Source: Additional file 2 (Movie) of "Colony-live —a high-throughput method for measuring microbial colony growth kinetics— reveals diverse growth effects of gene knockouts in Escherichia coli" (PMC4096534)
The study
The authors put flatbed scanners in an incubator, scan agar plates of densely arrayed Escherichia coli colonies repeatedly, and extract growth curves from each colony. They apply this to the Keio collection of single-gene knockout mutants of E. coli K-12.

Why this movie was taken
It is an example of the raw growth measurement. One whole rectangular plate of LB agar with kanamycin is seen at 37°C. Cells were pinned by robot in the 1536 format (48 columns by 32 rows). The caption does not say whether this plate carries wild type (BW25113) or knockout mutants, or which mutant is where. There is no fluorescent marker: scans are in transmitted light, and the method reads colony mass from how much light the colony absorbs. Single panel; handwriting at the right edge is a plate mark. The printed clock runs from 6 to 1177 min. The text states scans every 30 min for 20 h, but the 118 frames imply about 10 min each, some of them repeats. No scale bar.

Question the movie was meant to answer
How does each colony in the array change over time, and does this differ between colonies or positions on the plate?

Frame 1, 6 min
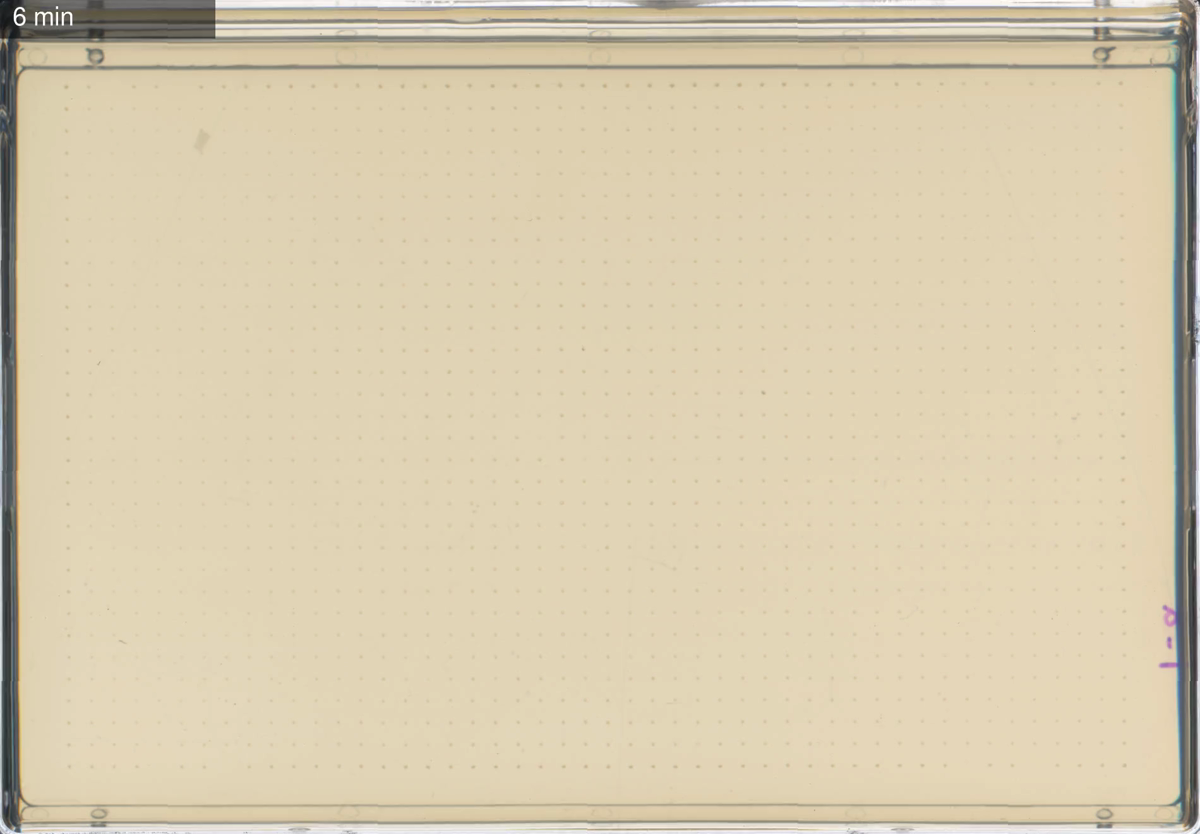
Each dot in this array is a separate population of E. coli K-12, placed by a pin on nutrient agar and about to found a colony. On LB at 37°C the cells take up mainly amino acids and peptides, grow and divide. A colony normally passes through a lag, near-exponential growth, then slowing as cells pile up and nutrients and oxygen run short inside it. Neighbours share the agar, so colonies with fewer neighbours, at the plate edge, may have more food. Kanamycin blocks protein synthesis by binding the ribosome; Keio mutants survive because a resistance cassette replaces the deleted gene, so any strain that thrives here should be resistant. Denser colonies absorb more transmitted light, letting the scans follow when each population emerges, how fast it grows and where it stops.

At 6 min the populations are essentially inocula, too early for appreciable division: only faint pinpoints mark the grid, with clear agar between them. All four outer lines, the top row most of all, are somewhat darker than the interior. This probably reflects more cells delivered or deeper pin imprints, since an edge advantage in feeding has had no time to act. Such unequal starts could later shift when colonies appear without any difference in growth rate.

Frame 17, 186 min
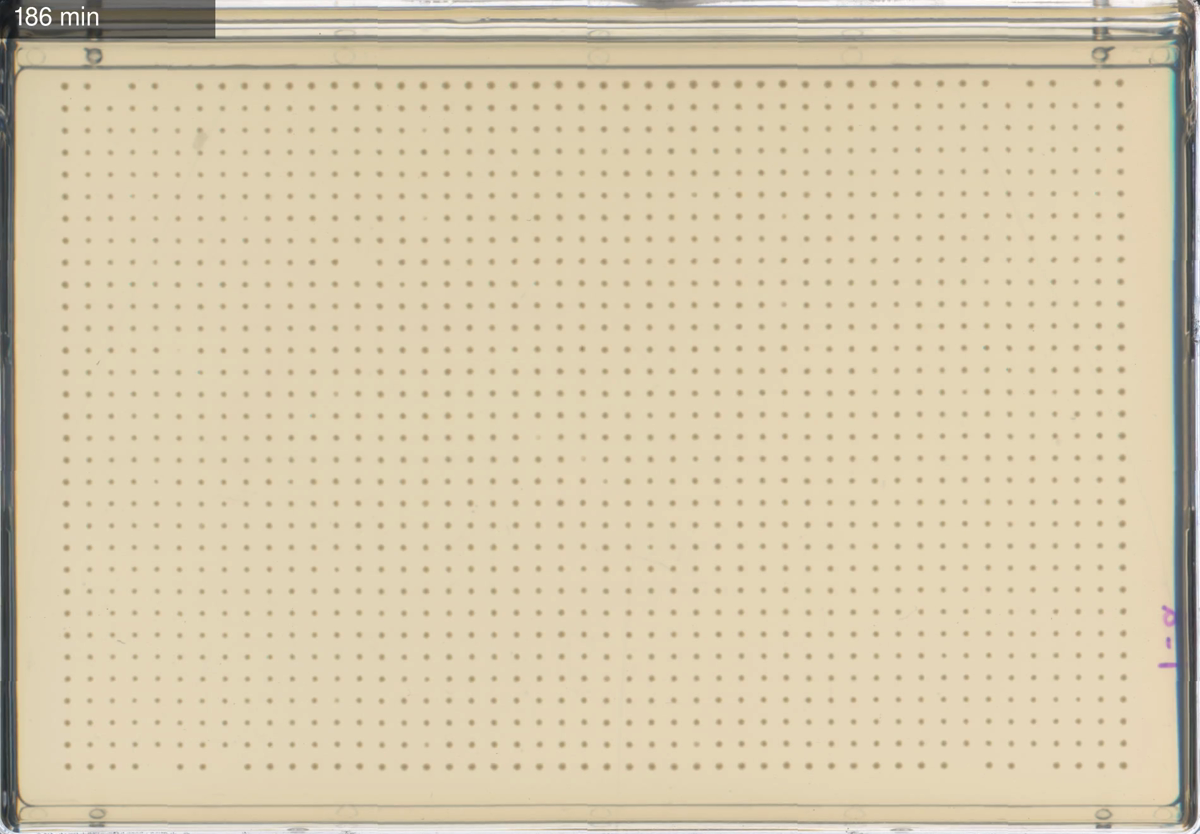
Nearly every population is now multiplying on the agar. The pinpoints have become dark, broader spots, about 0.6 mm across in the interior if the array has the usual 2.25 mm spacing, because more stacked cells absorb and scatter more light. Darkening is already apparent within the first hour and strengthens to 186 min without a plateau, so any lag was short, though cells too sparse to detect could hide early divisions. In rich medium at 37°C *E. coli* can double in about 20–30 min. The faint interior spots gain absorption severalfold, but the heavily inoculated top row only about 2.6-fold from 36 to 186 min. Either its piled-up cells are already restrained, or absorption understates their mass. Growth despite kanamycin fits resistance in most strains.

The outer lines remain the darkest, but their relative lead shrinks: their peak absorption falls from nearly twice the interior's at 36 min to about 1.2 times. That is what a larger inoculum would give as the others catch up, so better feeding is not needed yet. Scattered interior colonies lag behind neighbours, through slow growth, longer lag or fewer cells delivered. One interior site has no visible colony, perhaps a missed pin or non-growing strain, and another is only just detectable. The eight gaps in the top and bottom rows, in pairs that each flank two colonies, look like planned blanks or kanamycin-sensitive controls.

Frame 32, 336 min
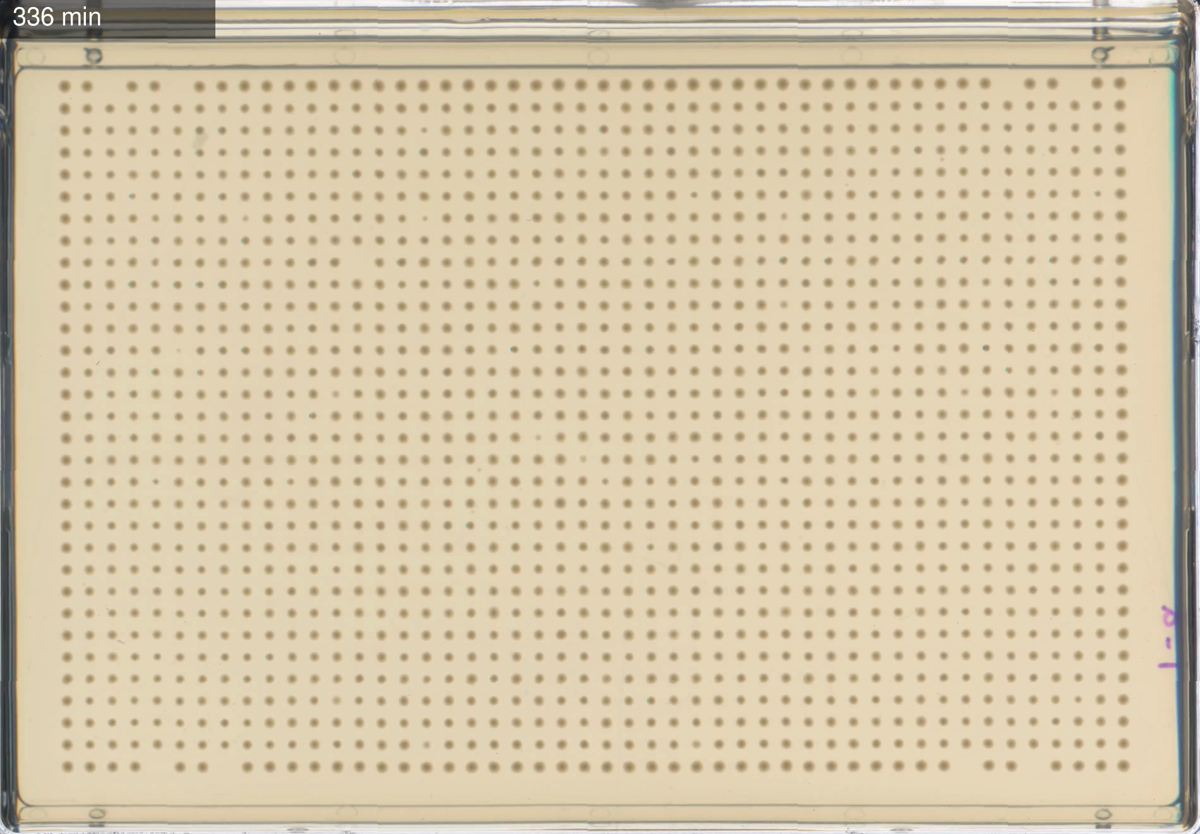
The colonies are now spreading outward as well as thickening. From 186 to 336 min interior colonies widen steadily from about 0.64 to 0.96 mm and their absorption rises about 2.5-fold, with no plateau. Many have a dense centre and paler rim, as expected if older layers are piled up in the middle while dividing cells push a thinner margin over fresh agar. In *E. coli* colonies growing on glucose on hard agar, a thin layer of cells at the periphery drives spreading, and its speed is limited by mechanical forces rather than food, whereas thickening depends on nutrients penetrating from below (PMC6411370). These scans cannot show which cells divide.

The edge lead, which shrank earlier, is growing again. Edge colonies go from about 1.4 to 1.5 times the interior colonies' area, with a sharp step to the next line in. A larger inoculum should matter less with time, so this fits an edge feeding advantage beginning to act on top of the head start. Interior colonies, by contrast, become slightly more alike, as late starters catch up. Some still stay small but dark-centred, suggesting restricted spreading, while others remain small and pale, suggesting slow growth or late emergence. The first few off-grid specks appear between the pinned colonies, probably from stray cells. The empty interior site and the paired gaps still show no growth, making a mere short delay less likely.

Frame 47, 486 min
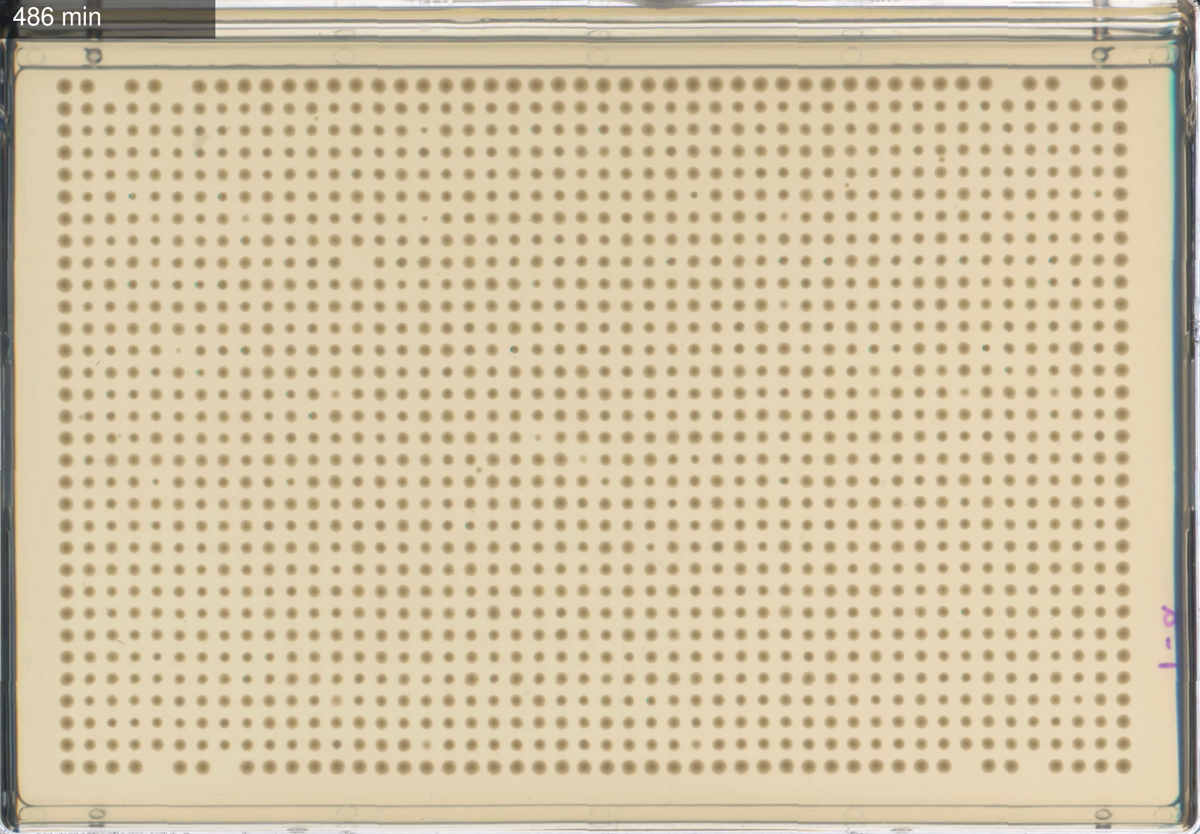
The colonies keep spreading, but their fronts are slowing while total growth is not. From 336 to 486 min interior colonies widen from about 0.96 to 1.22 mm, a little less than in the previous interval, yet their absorption rises by at least as much as before. Their centres still darken, though less strikingly. This fits expansion carried mainly by the margin, with thickening behind it, as cells in the thick centre run short of oxygen and nutrients, although absorption also becomes a less sensitive measure of mass in dense colonies.

The outermost colonies gain the most width and are pulling further ahead, to nearly 1.6 times the interior area. Unequal inocula alone would tend to matter less as growth slows, so this strengthens the case for better feeding at the edge. Empty positions begin to help their neighbours: in the second row, colonies directly inward of the top and bottom gaps, no larger than others in that row at 186 min, now tend to be larger. Beside the empty interior site, the colony below has gone from average to about a quarter larger than is typical and the one above has gained a little, but those on either side have not, so relief there is less certain. Pinned colonies remain separate, so any competition must act through the shared agar.

Compact and pale colonies persist, and the empty positions show no growth. More off-grid specks become clear, probably colonies from stray cells.

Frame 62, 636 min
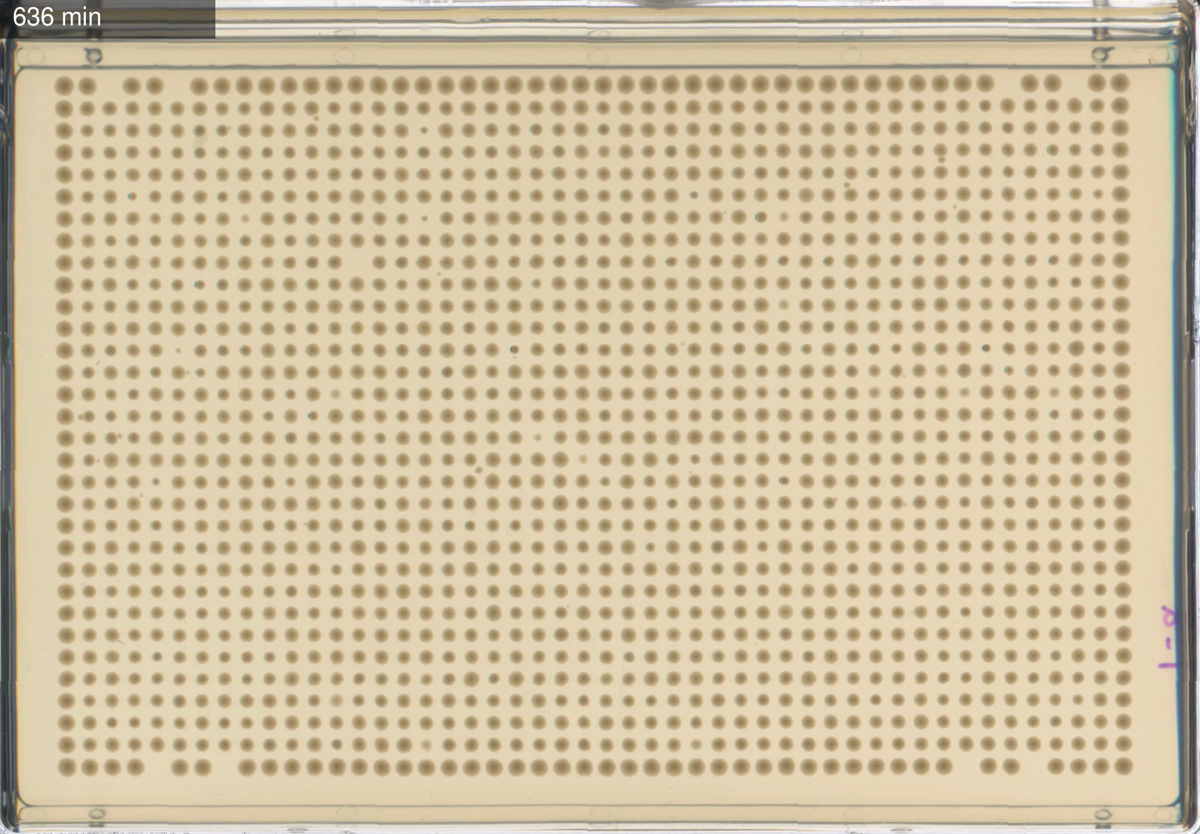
Most populations are still adding cells, by outward spreading together with thickening. From 486 to 636 min interior colonies widen from about 1.22 to 1.38 mm and gain about a third in absorption. The pale rims fill in most, and the centres also darken slightly. Cells are probably dividing near the margin and thickening the layer behind the front, while the older centre adds less. No plateau is visible.

The compact, dark-centred colonies are now separating into different outcomes. Several have gained a broader skirt, so they were probably just later to spread. A few remain tight and dark, and some pale ones stay thin, consistent with lasting strain differences, though a poor inoculum remains possible.

Edge colonies keep their lead, and in the bottom row and left column they spread further toward the open agar than toward the array, although nothing touches their inner side. That points to food arriving from the margin. The gaps show the same effect on a smaller scale. Second-row colonies directly inward of a gap are now about 13% larger in area than others in their row and larger than those just beside them, and edge colonies flanking gaps, which started smaller, have caught up. One missing neighbour therefore does help. The gaps stay empty, while nearly all the off-grid specks, probably colonies from stray cells, are now visible.

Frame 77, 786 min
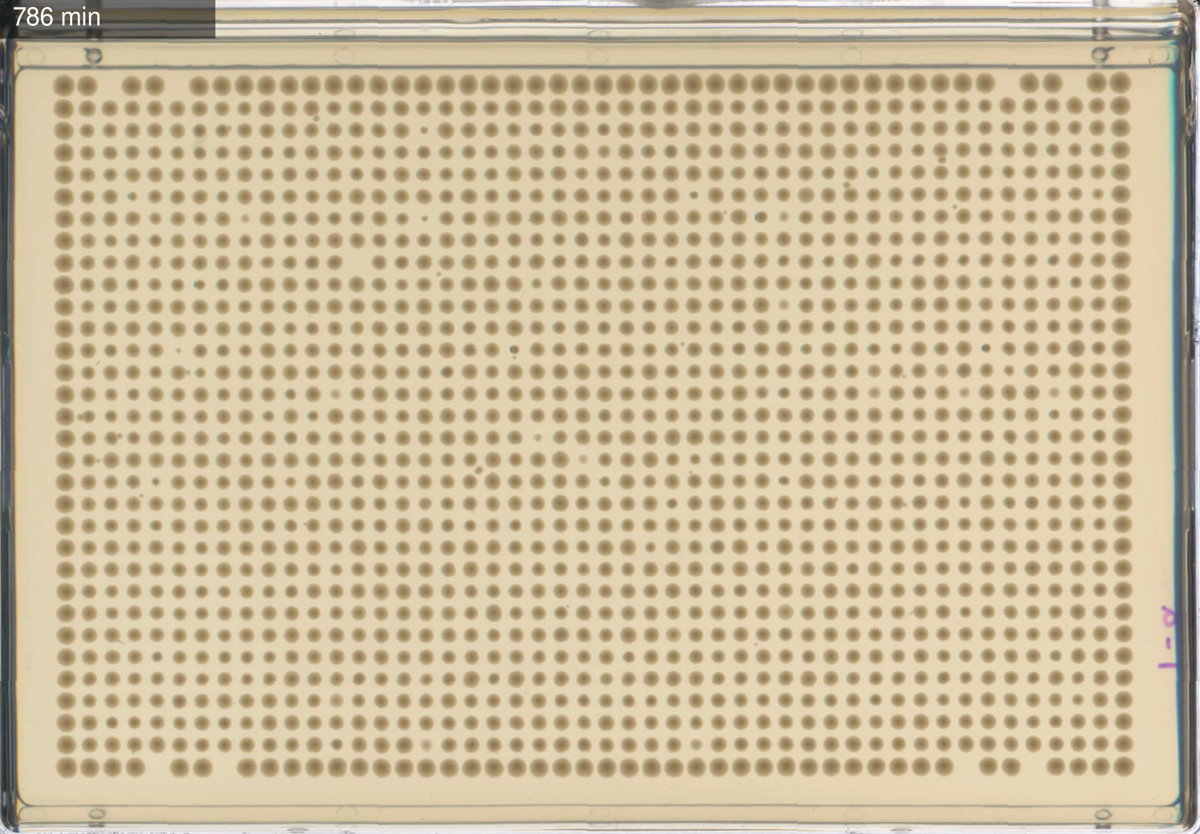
The populations are still growing strongly in mass while their outward spread slows. From 636 to 786 min interior colonies widen only from about 1.38 to 1.51 mm, but their absorption rises by about a quarter, as large an absolute gain as in the interval before, because rims and centres both become denser. The agar beneath them is therefore not yet exhausted. Cells near the margin probably still divide and pile up behind the front, while many in the thick interior may be approaching stationary phase. In LB, *E. coli* typically slows once easily used amino acids run down; neither depletion nor oxygen shortage is measured here.

The outermost colonies still widen most visibly. Those in the top row nearly touch their neighbours, yet remain large, and all four outer lines now reach further toward the open agar than toward the array, consistent with supply from the margin. The advantage is also reaching inward: second-line colonies are now about 12% larger in area than those deep in the array.

The palest colonies gain only about half as much area, in proportion, as typical colonies, and a few of the tightest dark ones barely change. A late start alone explains this less well, unless faster neighbours have already drained the shared agar; some dark centres may also be partly pin dents. Off-grid colonies stay small, as expected of few founders among established competitors. The gaps remain empty.

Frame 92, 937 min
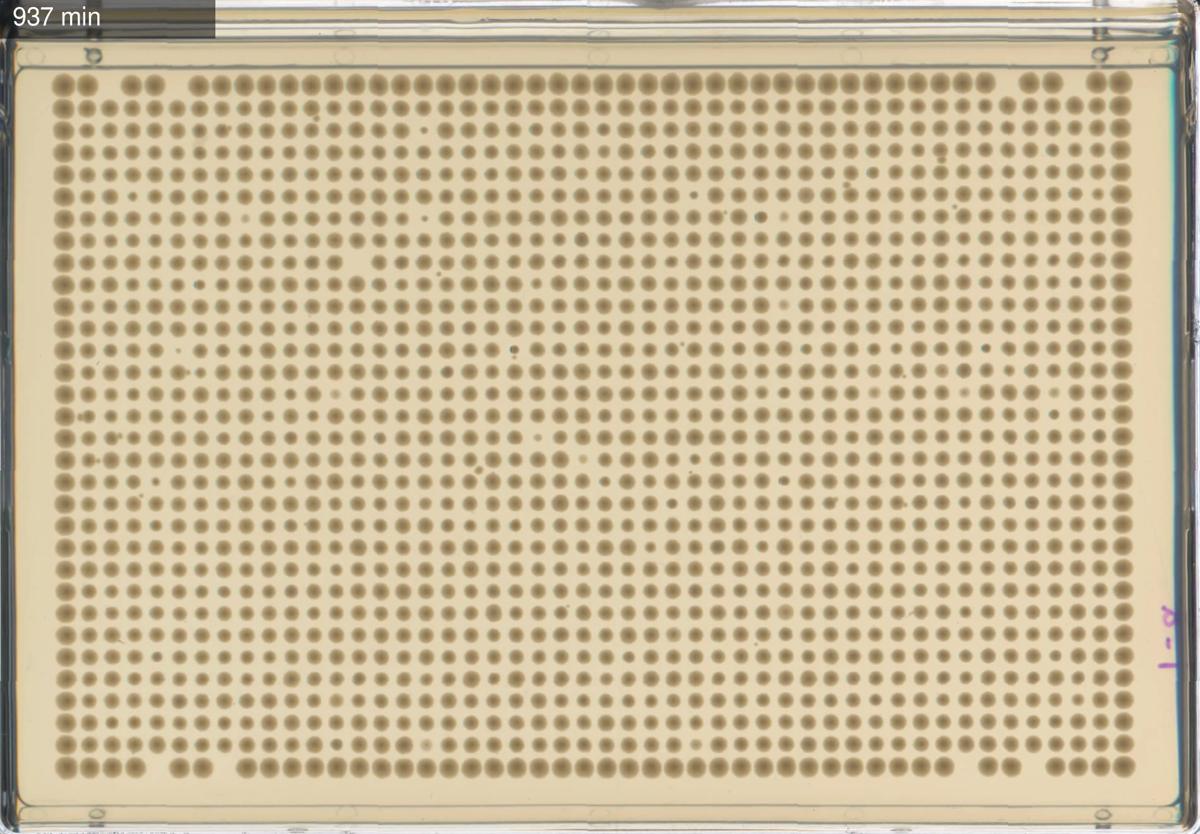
The interior populations are only beginning to slow, and they still add cells mainly by thickening. From 786 to 937 min interior colonies widen by just 0.07 mm, but rims and centres both become denser and absorption rises by nearly a fifth, a slightly smaller gain than in the interval before. The outer columns and rows add a little more in proportion and so keep pulling ahead; several top-row colonies now all but touch. This gradual divergence fits final size being limited by each colony's share of the agar, so a large late colony need not have divided faster.

Colonies beside food that nobody else uses are favoured throughout: edge colonies extend furthest toward the open margin, and second-row colonies inward of a gap are clearly larger than their neighbours.

A growing share of interior cells is probably entering stationary phase. In other *E. coli* cultures, starvation raises ppGpp and RpoS, which cut ribosome production and switch on stress protection. No colony visibly fades or shrinks, so there is no sign of mass lysis, although absorption cannot tell dividing cells from resting ones.

The palest colonies have almost stopped widening and the gaps stay empty, so late catch-up by these now looks unlikely. Compact colonies vary: a few stay tight, but one beside the outer column is still broadening. Whether genotype or early competition held them back remains unresolved.

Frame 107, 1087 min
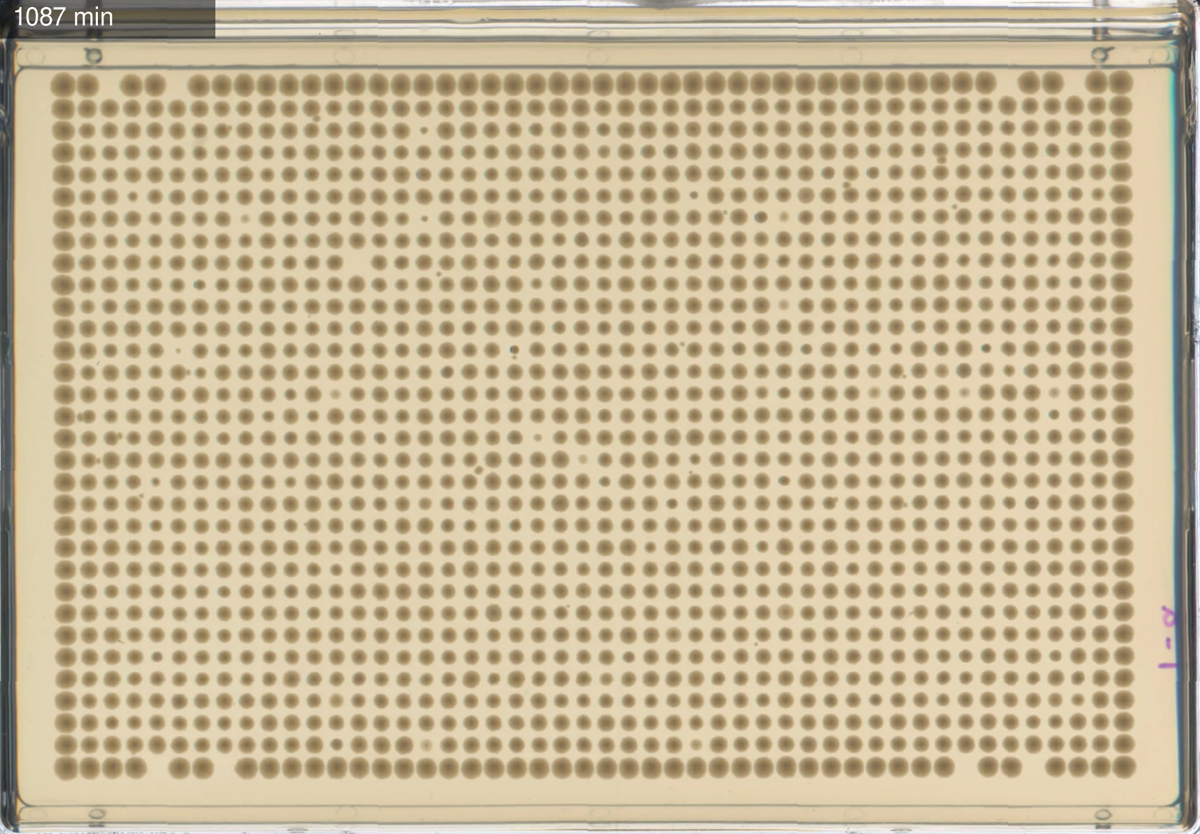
Net growth now comes to a stop in the interior, while the outermost colonies still expand. Between 937 and 1087 min interior colonies gain about 4% in area and 7% in absorption, nearly all of it before roughly 1050 min, after which they hardly change. Edge colonies gain about 8–9% in area and 13–14% in absorption, and many neighbours in the top row and outer columns touch or nearly touch, with flattened facing sides.

The interior cells have probably used up most of what they share. Small nutrients can diffuse several millimetres through agar in 18 h, further than the usual 2.25 mm spacing of a 1536 array, so interior colonies likely draw on one common, drained pool. The edge colonies stand between that pool and the open margin and probably intercept much of its supply. Interception is incomplete: second-line colonies are now about a quarter larger in area than deep ones and third-line colonies slightly larger, so the advantage grades inward over at least two lines. In pinned yeast arrays, edge effects likewise strengthen with time and reach several layers, and trimming the spare agar greatly reduces them (PMC9560512). Waste products or pH changes could also help halt growth.

Pale colonies are unchanged and the gaps remain empty. Most compact colonies are nearly static, though the one beside the outer column has kept broadening, so position still affects how far a slow colony gets.

